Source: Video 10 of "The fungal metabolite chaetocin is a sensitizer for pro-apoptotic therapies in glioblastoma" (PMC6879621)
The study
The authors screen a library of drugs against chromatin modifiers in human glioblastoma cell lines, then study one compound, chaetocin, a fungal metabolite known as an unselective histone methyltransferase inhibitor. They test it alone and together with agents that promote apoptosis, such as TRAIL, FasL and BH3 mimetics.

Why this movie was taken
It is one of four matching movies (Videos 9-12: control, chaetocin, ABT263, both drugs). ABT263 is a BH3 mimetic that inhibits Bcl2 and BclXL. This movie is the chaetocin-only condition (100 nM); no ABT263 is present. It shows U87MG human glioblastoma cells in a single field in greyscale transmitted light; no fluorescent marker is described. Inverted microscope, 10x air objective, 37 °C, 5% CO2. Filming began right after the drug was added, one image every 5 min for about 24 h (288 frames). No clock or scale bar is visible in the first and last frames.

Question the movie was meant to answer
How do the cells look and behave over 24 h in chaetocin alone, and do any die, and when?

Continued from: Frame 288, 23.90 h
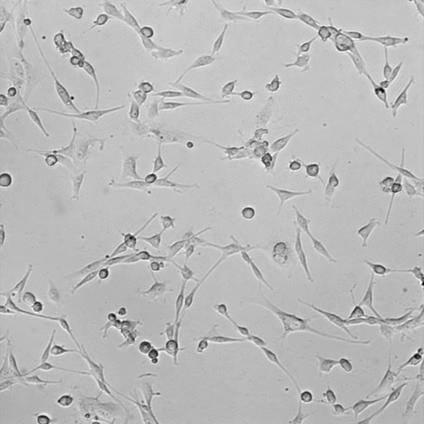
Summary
U87MG cells migrate by balancing actin-driven protrusion and integrin adhesion against actomyosin contraction. When adhesions fail, a tensioned cell recoils into a compact body; new adhesions let it spread again. Through 24 h in chaetocin, this machinery kept working. Cells lost and regrew processes from the first hour (0.58-3.08 h), and still did so at 23.23-23.90 h. Many joined tethered chains that repeatedly tightened and loosened.

Division continued too. Rounded cells became equal pairs around 5.75, 6.66, 8.4, 13.9, 16.2 and 19.07 h, and several pairs flattened into spindles. Dividing spheres often blebbed violently just before or after the furrow (7.83, 9.49, 13.66, 19.2 h), so blebbing did not by itself mean death. Two doublets lost their furrows and spread as one cell (10.1-11.4 and 20.15-21.2 h).

Most death candidates re-spread or divided, including the lower-left sphere that regained processes by 17.49-18.57 h. Two did not. The likely reading is that enough survival signalling remained in most cells, with Bcl2 and BclXL not drugged, but the movie cannot show that mechanism.

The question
In chaetocin alone, most cells remained attached, motile and contractile for 24 h, with transient roundings and continuing division. There was no wave of death, but two individual deaths can be timed. A lower-left cell collapsed by about 10 h, burst into pale lobes at 12.74 h and was gone by 13.74 h. A cell near the centre condensed at 9.1 h, fragmented at 11.5-12.3 h, swelled into a pale vesicle by 12.74 h and was gone by 14.49 h. A lower-left cell shedding a dark satellite from 23.48 h may be a third.

A count of isolated compact round cells stayed at 4-12 per field here and 4-12 in the matched control, but rose from 1 to 19 by 7 h in a parallel BH3-mimetic movie, the combination with ABT263. Chaetocin alone therefore did not produce mass rounding. The count misses clustered cells, and without a death marker rare deaths cannot be attributed to the drug; a persistent dark sphere also sits in the control.

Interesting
First, furrows regressed in two clear cases, and a third pair (5.91-7.08 h) ended as one lobed body. Failed cytokinesis should leave binucleate cells. Chaetocin could act through centromeric chromatin or oxidative stress, but the control rate was not measured, so confidence in a drug effect is low. H2B-GFP with a membrane marker, scored in drug and control, would test it.

Second, two spheres stayed smooth and undivided: the central one from about 17.65 h and one right of the large branched cell from about 15.2 h, both to the end, although a cell rounding beside the first divided in about an hour and a half. Mitotic delay is possible; chaetocin causes G2/M arrest in gastric cancer cells (PMC6813365). Detachment would look the same. Phospho-H3 staining and tubulin imaging would separate them.

Third, right of centre, a rounded neighbour crumpled over a flat cell from 15.2 h, became an oval body on it by 19.5 h and looked vacuolated by 23.9 h. This may be engulfment, or simple overlap with a stressed cell; confidence is low. Mixed-colour co-culture, LAMP1 and caspase-3 reporters would distinguish them.

